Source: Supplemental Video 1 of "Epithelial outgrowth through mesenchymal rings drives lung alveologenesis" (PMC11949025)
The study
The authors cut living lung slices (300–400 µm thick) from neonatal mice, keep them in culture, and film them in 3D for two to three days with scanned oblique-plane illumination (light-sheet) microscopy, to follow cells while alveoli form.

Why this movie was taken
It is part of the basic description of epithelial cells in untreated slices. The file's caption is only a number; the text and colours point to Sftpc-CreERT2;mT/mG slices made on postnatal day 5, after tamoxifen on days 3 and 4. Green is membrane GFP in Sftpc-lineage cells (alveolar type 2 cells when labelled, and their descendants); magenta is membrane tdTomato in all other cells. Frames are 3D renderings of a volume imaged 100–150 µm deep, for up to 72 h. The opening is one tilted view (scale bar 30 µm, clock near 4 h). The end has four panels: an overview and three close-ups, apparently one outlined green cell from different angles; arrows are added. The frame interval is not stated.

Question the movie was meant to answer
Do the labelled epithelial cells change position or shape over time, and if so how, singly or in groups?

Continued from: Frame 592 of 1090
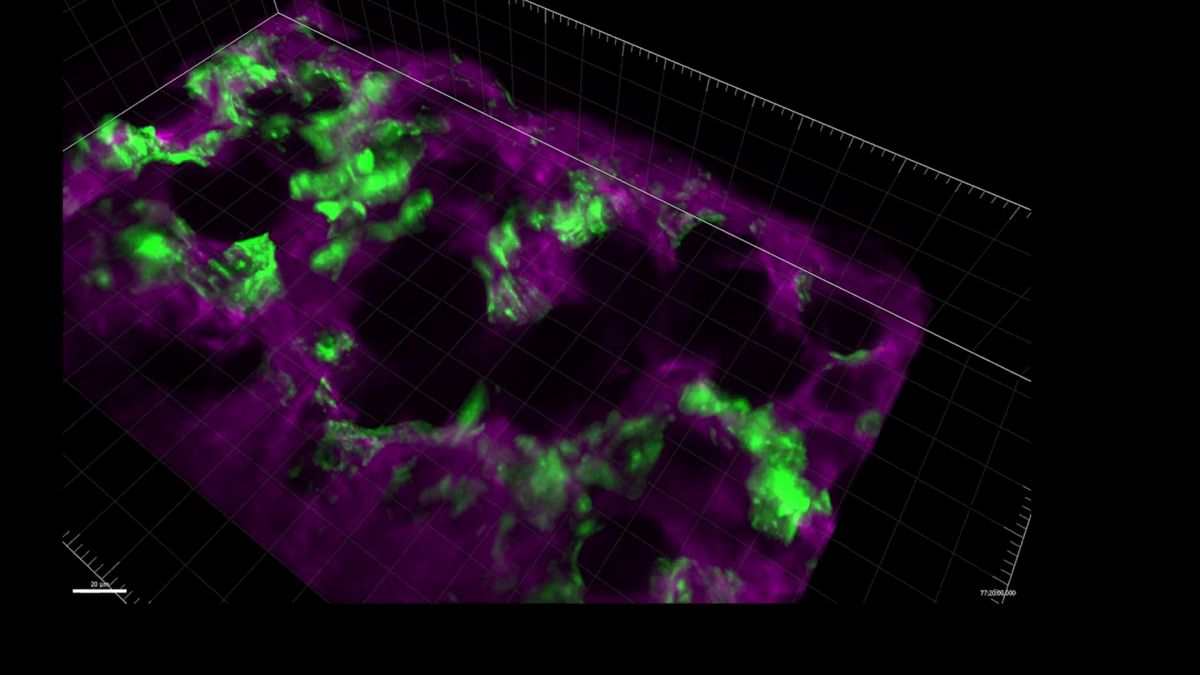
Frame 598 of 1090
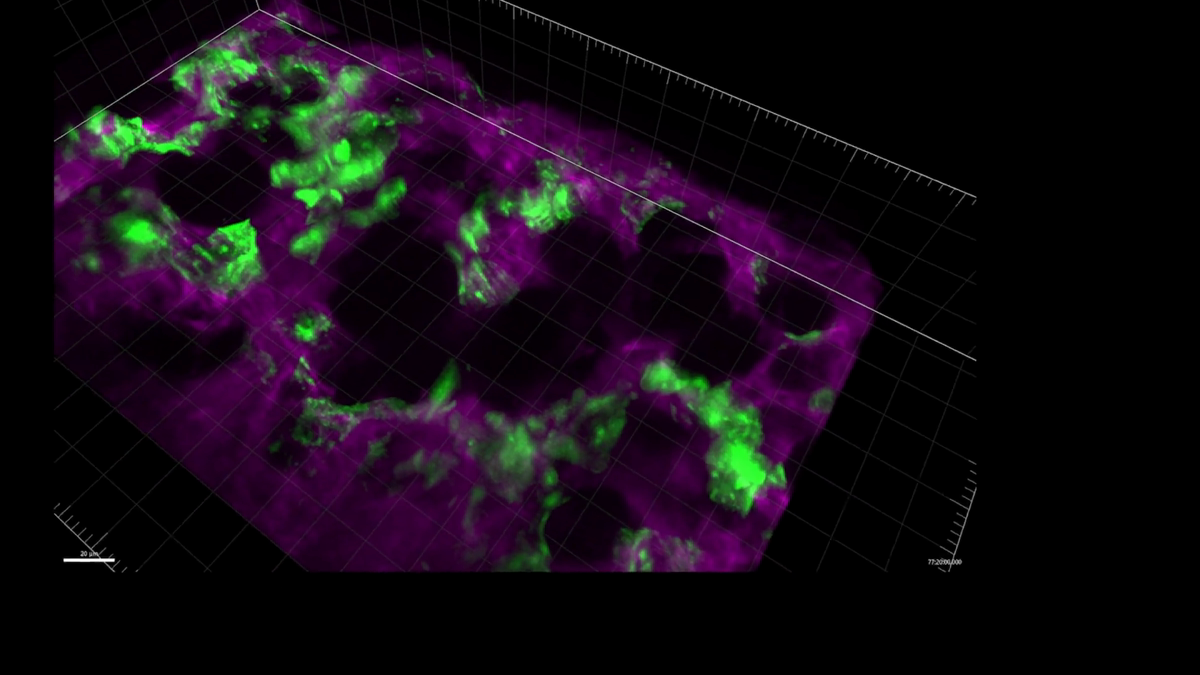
The tissue is still held at about 77 h, so no cell moves or changes shape. The GFP-positive cells, septa and airspaces shrink together with the scale bar as the display pulls back, so this is not tissue contraction.

The still endpoint offers one more useful contrast near the cut-off side. A thin GFP-positive profile, about 20 µm long and only a few µm thick, lies along the slender tdTomato-positive wall between two small airspaces. A short distance away, the compact chain is several times thicker. Lineage-labelled epithelium can therefore be flat and bulky within the same small region, which points to local differences between cells or their walls rather than one slice-wide stretch. The thin profile could be a cell flattening toward a type 1-like shape, but equally a sheet seen edge-on or an AT2 cell stretched by its septum. This endpoint alone does not show when it took that form.

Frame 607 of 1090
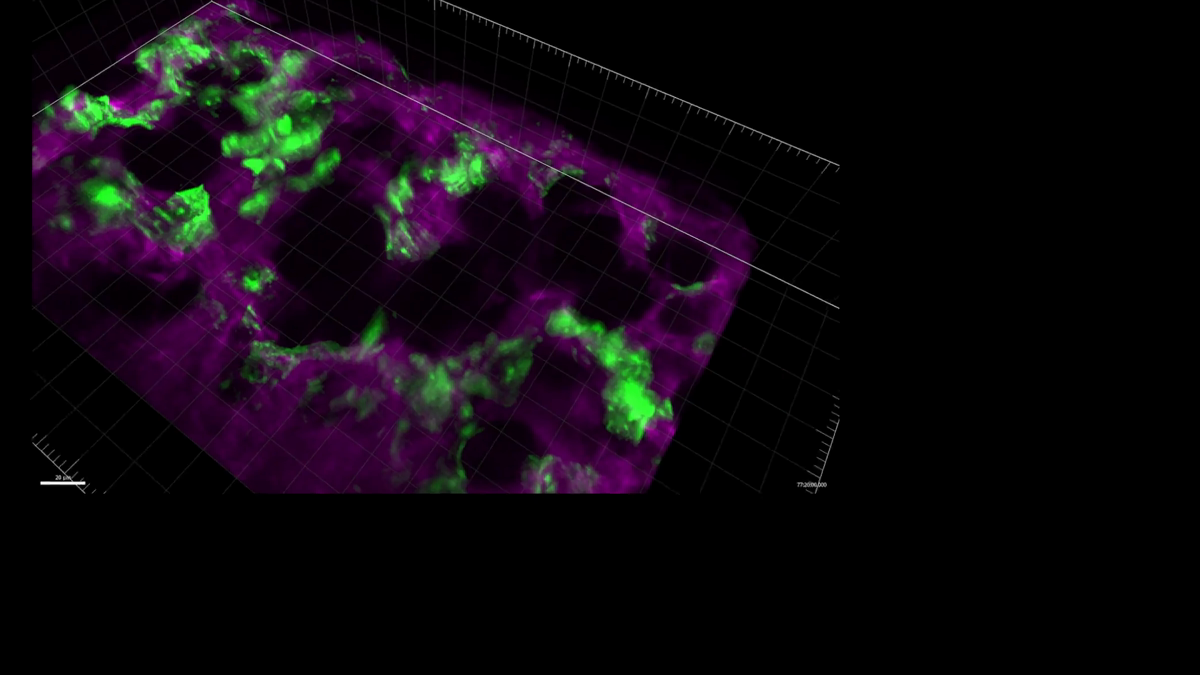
The tissue is still held at about 77 h, so the epithelium and septa do nothing new. Cells, airspaces and scale bar shrink together, and every GFP-positive group keeps its outline and neighbours, so the smaller airspaces do not mean that the slice has contracted.

The still endpoint shows one further arrangement. Between the spike and the compact chain, a dimmer, lobed GFP-positive group lines the lower wall of the joined central airspaces for roughly 60 µm, and a thin GFP-positive strand runs from it beside a smaller airspace. This is too large for one AT2 cell and is probably several lineage cells, some of them thinned along the wall. Its dimness could reflect membrane spread over a larger area, but deeper position or overlying tissue would dim it too, so brightness alone does not show flattening.

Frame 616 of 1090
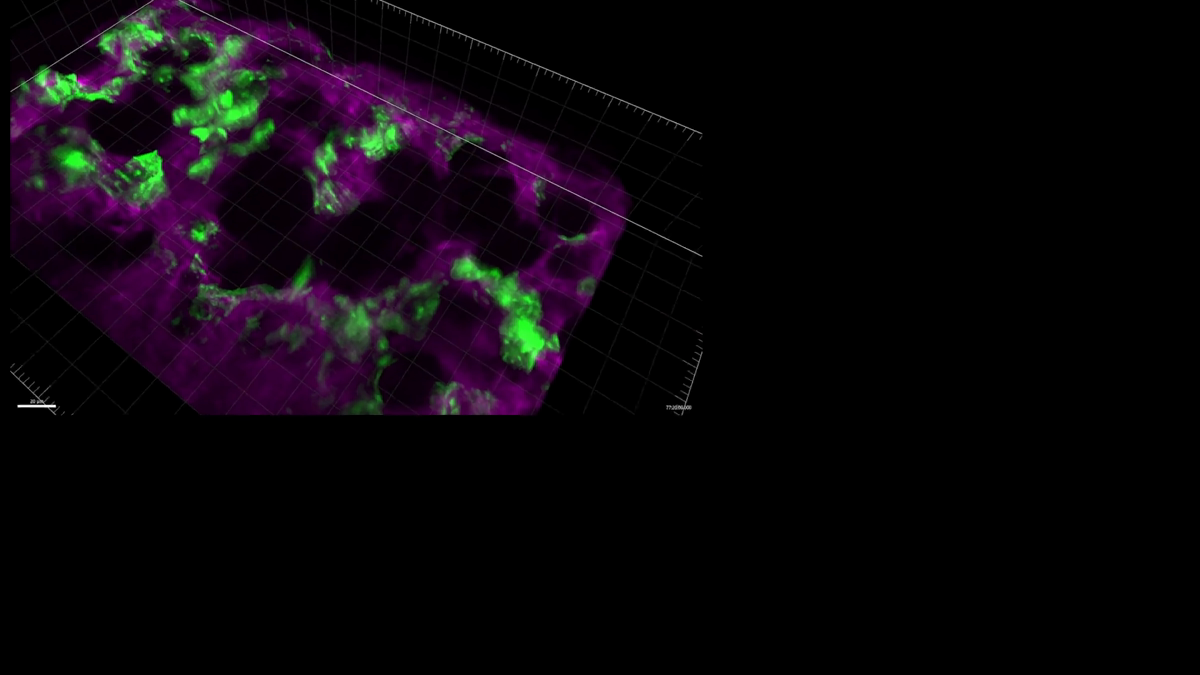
The tissue is still held at about 77 h, so no cell moves or reshapes. Cells, airspaces and scale bar shrink in proportion, and every GFP-positive group keeps its outline and neighbours, which rules out contraction of the slice.

The held view does show how epithelium is arranged along the partition that projects into the joined central airspaces. A bright, bulky GFP-positive group sits near its base, while the dimmer, ridged sheet covers the free-looking tip, with a tdTomato-positive core beside both. Thicker cells at the base and thinner ones at the tip would fit AT2-like cells staying in a sheltered corner while lineage cells spread over the exposed septum. That remains a guess, because the sheet is also seen more face-on, and neither fate nor shared ancestry can be read from these membranes. Its ridges could be membrane folds or sampling steps, so they are not evidence of protrusive activity.

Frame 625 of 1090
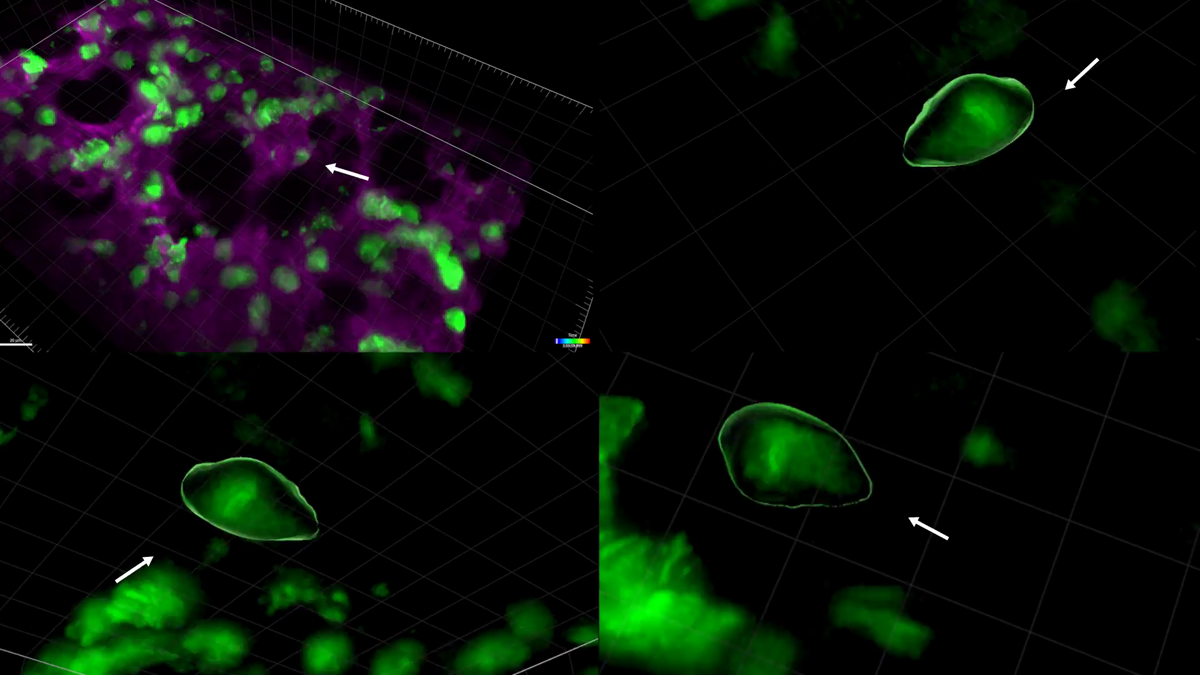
The film has jumped back to an early time point, so the return of compact, separate GFP-positive cells is not a reversal of spreading. Just before the jump, a fine outline appeared around the ridged sheet at the septal tip; the arrowed cell now sits on the partition between the central airspaces. The authors therefore apparently treat both as the same cell, which supports the earlier reading that this cell became the sheet, pending continuous tracking.

At this stage the cell is a compact ovoid, roughly 10–15 µm long, tapered toward one end in all three close-ups, and consistent with an AT2 cell. No GFP-positive neighbour touches it, so its later change can be judged as that of a single labelled cell. It is not necessarily isolated, because the close-ups omit tdTomato and so hide unlabelled neighbours. The taper could be a polarised edge or fit to the wall, and the outline is a smoothed segmentation rather than membrane itself.

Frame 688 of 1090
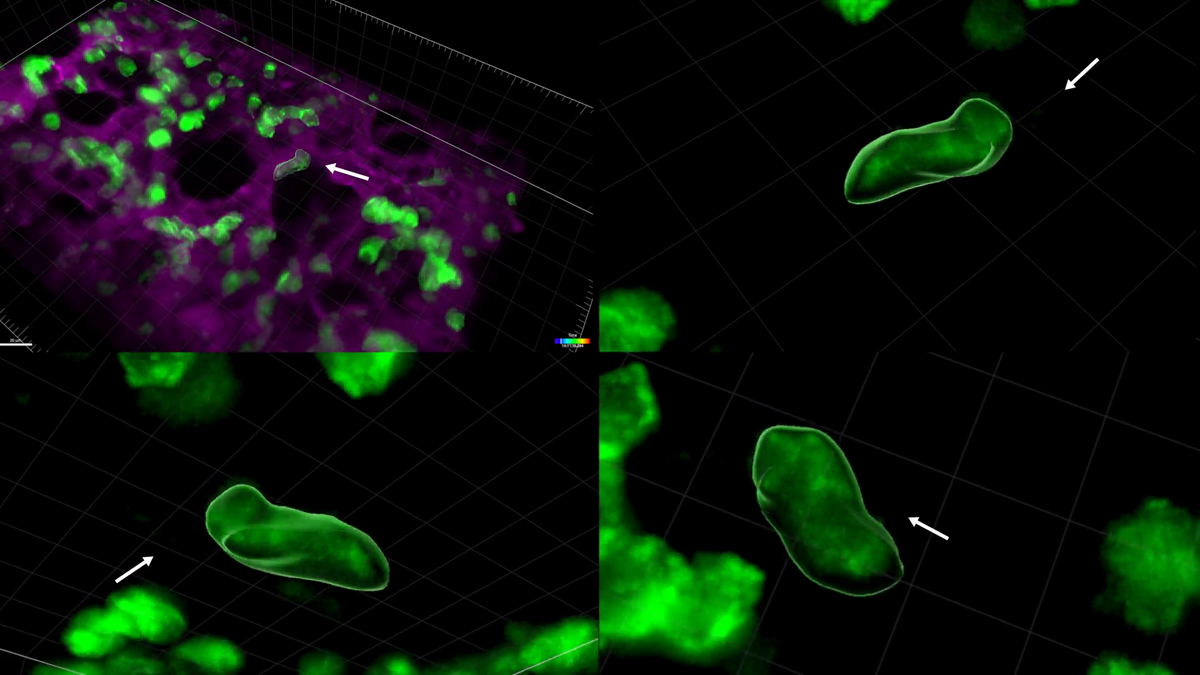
The arrowed AT2-lineage cell changes from a compact ovoid to a longer, bent body over roughly 10 h (the small clock runs from about 4 h to 14 h). The change comes in two phases. The cell first becomes blunter and more angular, losing its initial taper, then from about 10 h extends mainly from one end, finishing at least a third longer with a slight waist. All three angles show this, and the GFP-positive body lengthens with the outline, so neither viewing angle nor segmentation alone explains it.

No labelled neighbour touches it, which makes this individual reshaping rather than group rearrangement. Asymmetric extension fits actin-driven spreading along the septal wall, while the bend and curved face may reflect moulding to that wall. The surrounding airspaces and nearby GFP-positive groups also shift, so passive stretch may contribute. The cell is still thick, an elongated intermediate rather than a sheet, and its shape establishes no type 1 fate.

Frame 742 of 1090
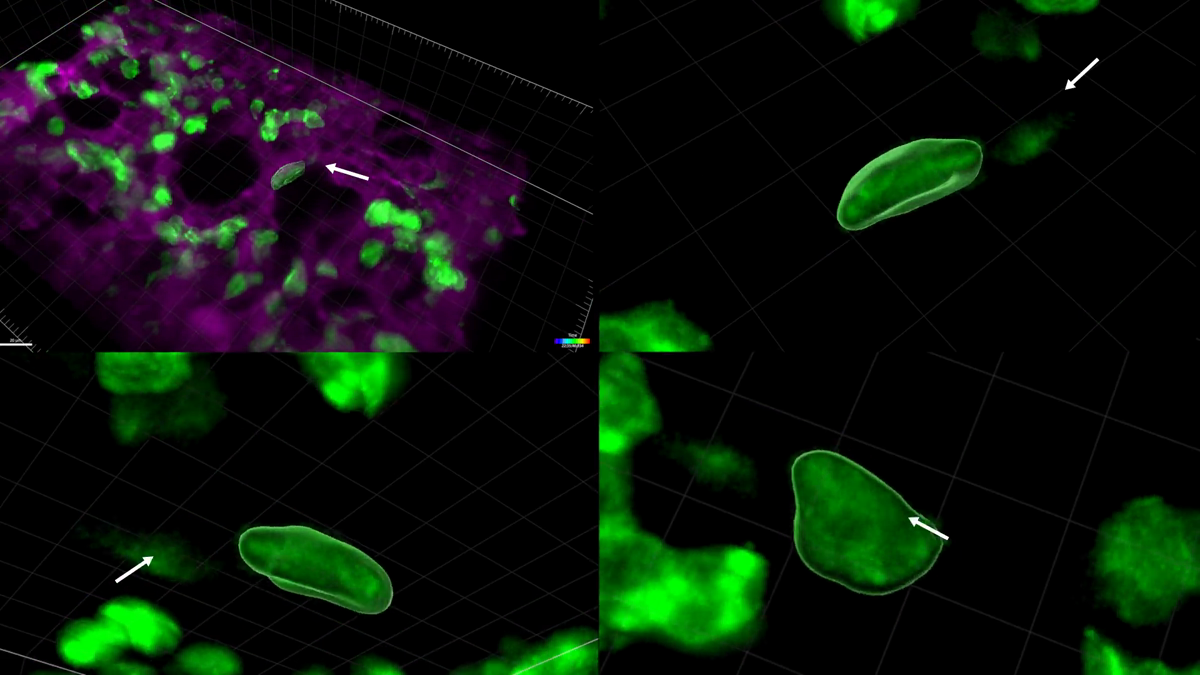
The arrowed AT2-lineage cell exchanges length for breadth, so its elongation was a transient stage rather than steady lengthening. Over roughly 8–9 h (about 14 h to nearly 23 h), it first bends into a crescent, reaching its greatest length near 17 h, and pushes out a narrow tip. It withdraws that tip within about 2 h, extends it again briefly near 20 h, and then fills out into a broad, roughly triangular plate. By the end it is 10–15% shorter than at the start but about a fifth wider face-on, while still slim from the side, which shows widening without measuring area or volume.

Its body also shifts a few µm relative to the nearest labelled cells. Extension at one end before the rear follows suggests adhesion and actomyosin contraction, although local wall movement could contribute.

A faint GFP patch gradually brightens beyond the opposite end, outside the outline. It could be a thin process, a neighbour entering view or one accumulating reporter, so the cell's isolation from other labelled cells is less certain.

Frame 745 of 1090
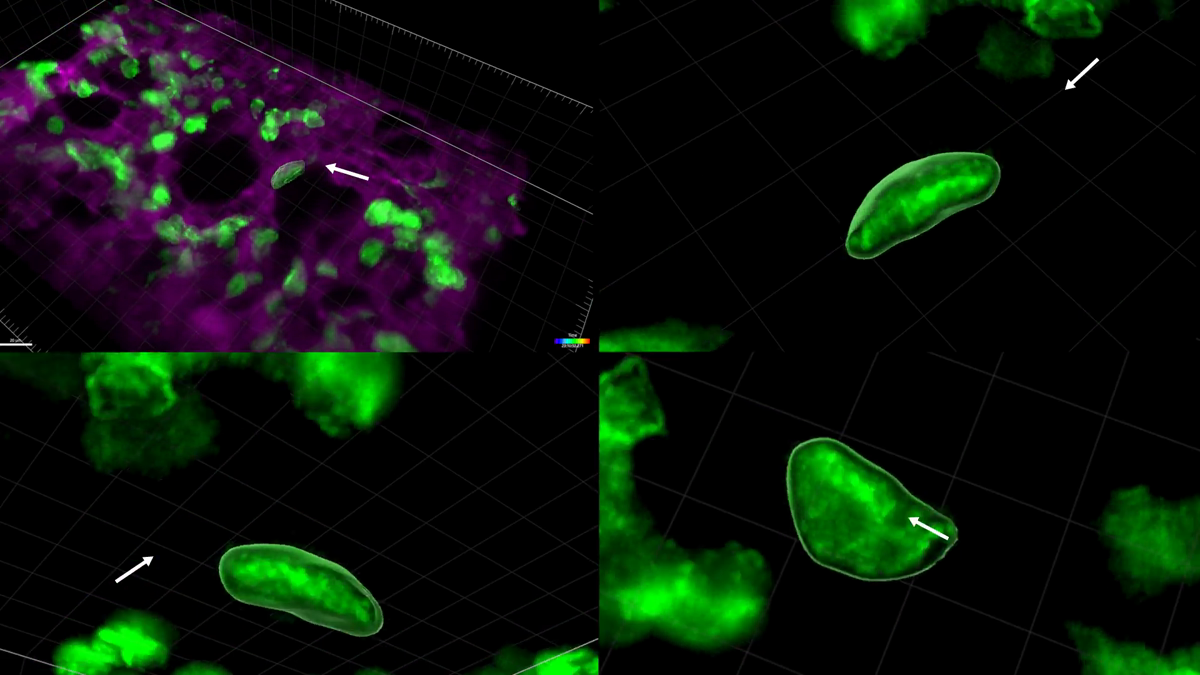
The arrowed AT2-lineage cell keeps its broad, plate-like body while the tissue around it shifts abruptly, so this interval adds little new reshaping. Over roughly half an hour, nearly all the change falls within one time step: the cell and its labelled neighbours move together, a nearby GFP-positive cell suddenly shows a hollow membrane rim, and brighter patches appear inside the arrowed cell. This is probably the same block shift seen in the first view near 23 h. A change in depth or focus explains it better than coordinated membrane remodelling in minutes.

Face-on, the cell ends slightly longer, with a shallow notch and a small pointed end. That could be a new protrusion, but its timing makes it uncertain. The faint GFP patch beyond the opposite end dims, then vanishes at the shift. Its earlier brightening may therefore have reflected slow drift into view, rather than a process growing or a reporter accumulating, and its loss is not evidence of retraction or death.

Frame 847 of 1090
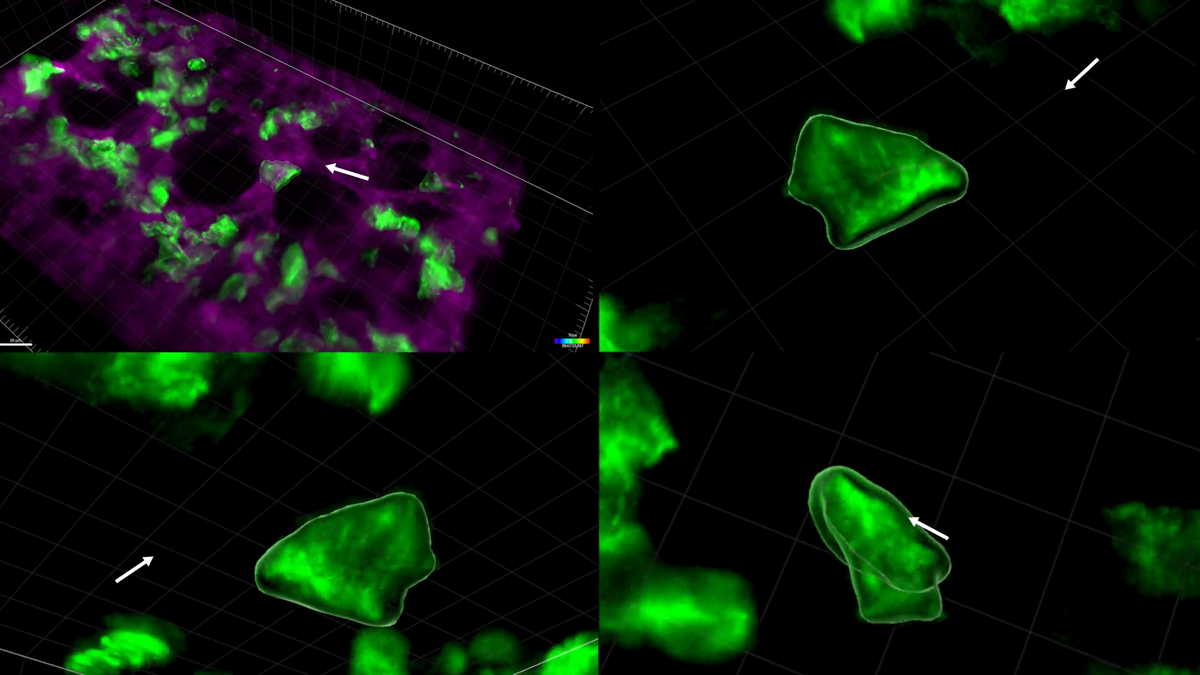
The arrowed AT2-lineage cell spreads in a second plane, turning from a bent plate into a folded, angular sheet over roughly 16–17 h (about 23 h to 40 h). It changes little at first. A lobe then emerges from one side near an end, giving the cell a forked outline, and the gap between the arms fills in to form a broad sheet. Most of this takes some 6–8 h, from about 28 to 36 h; later the corners mainly sharpen.

The fork and infilling suggest that actin-rich protrusions advance and the membrane between them follows, probably adhering around the septal edge. Sharp corners with concave margins would fit tension between anchor points. A tilting wall alone would not produce this sequence, so the tilt explanation raised earlier weakens. The original face narrows as the new one appears, so some rotation or redistribution is likely. Yet once the lobe starts, the outlined area nearly doubles in two views and holds steady in the third, so real spreading is also likely.

Faint GFP fringes beyond the outline precede the lobe, so segmentation probably exaggerates its suddenness. Nearby labelled cells largely hold position, favouring local activity, although no marker establishes type 1 fate.

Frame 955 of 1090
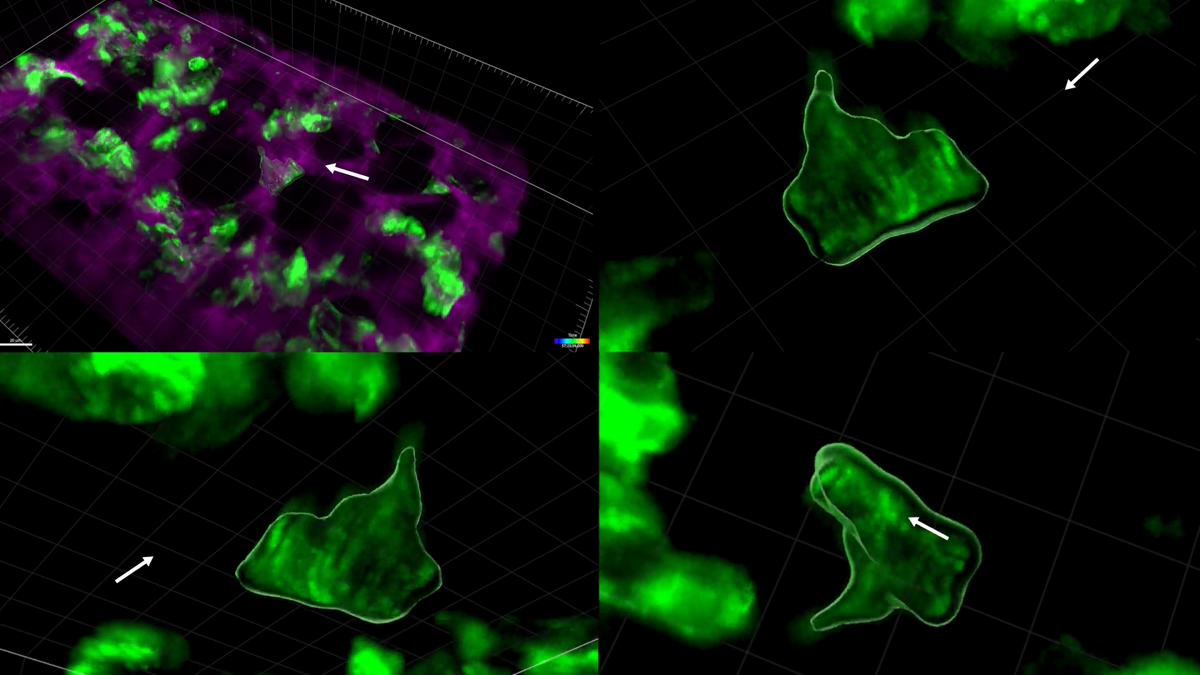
The arrowed AT2-lineage cell goes from a folded sheet to a spiked, anchored one over roughly 18 h (the small clock runs from about 40 h to 57 h). For most of this time it slowly broadens, while one corner sharpens and the margin beside it turns concave. In the last 3 h or so that corner shoots out a narrow process. In the third view, the blocky side lobe flares and then tapers into an arm, probably the same process.

Fuzzy GFP appears beyond the corner beforehand and still extends past the outlined tip, so the process began earlier and is longer than the segmentation shows. Concave edges between corners again fit actomyosin tension between adhesions. The process could be active protrusion or membrane drawn out by a moving wall.

The cell's mean GFP signal falls by about a third as its outline widens by a fifth to a third, while labelled tissue overall keeps its brightness. That favours membrane thinned over a larger area rather than general bleaching. Type 1 fate remains untested.

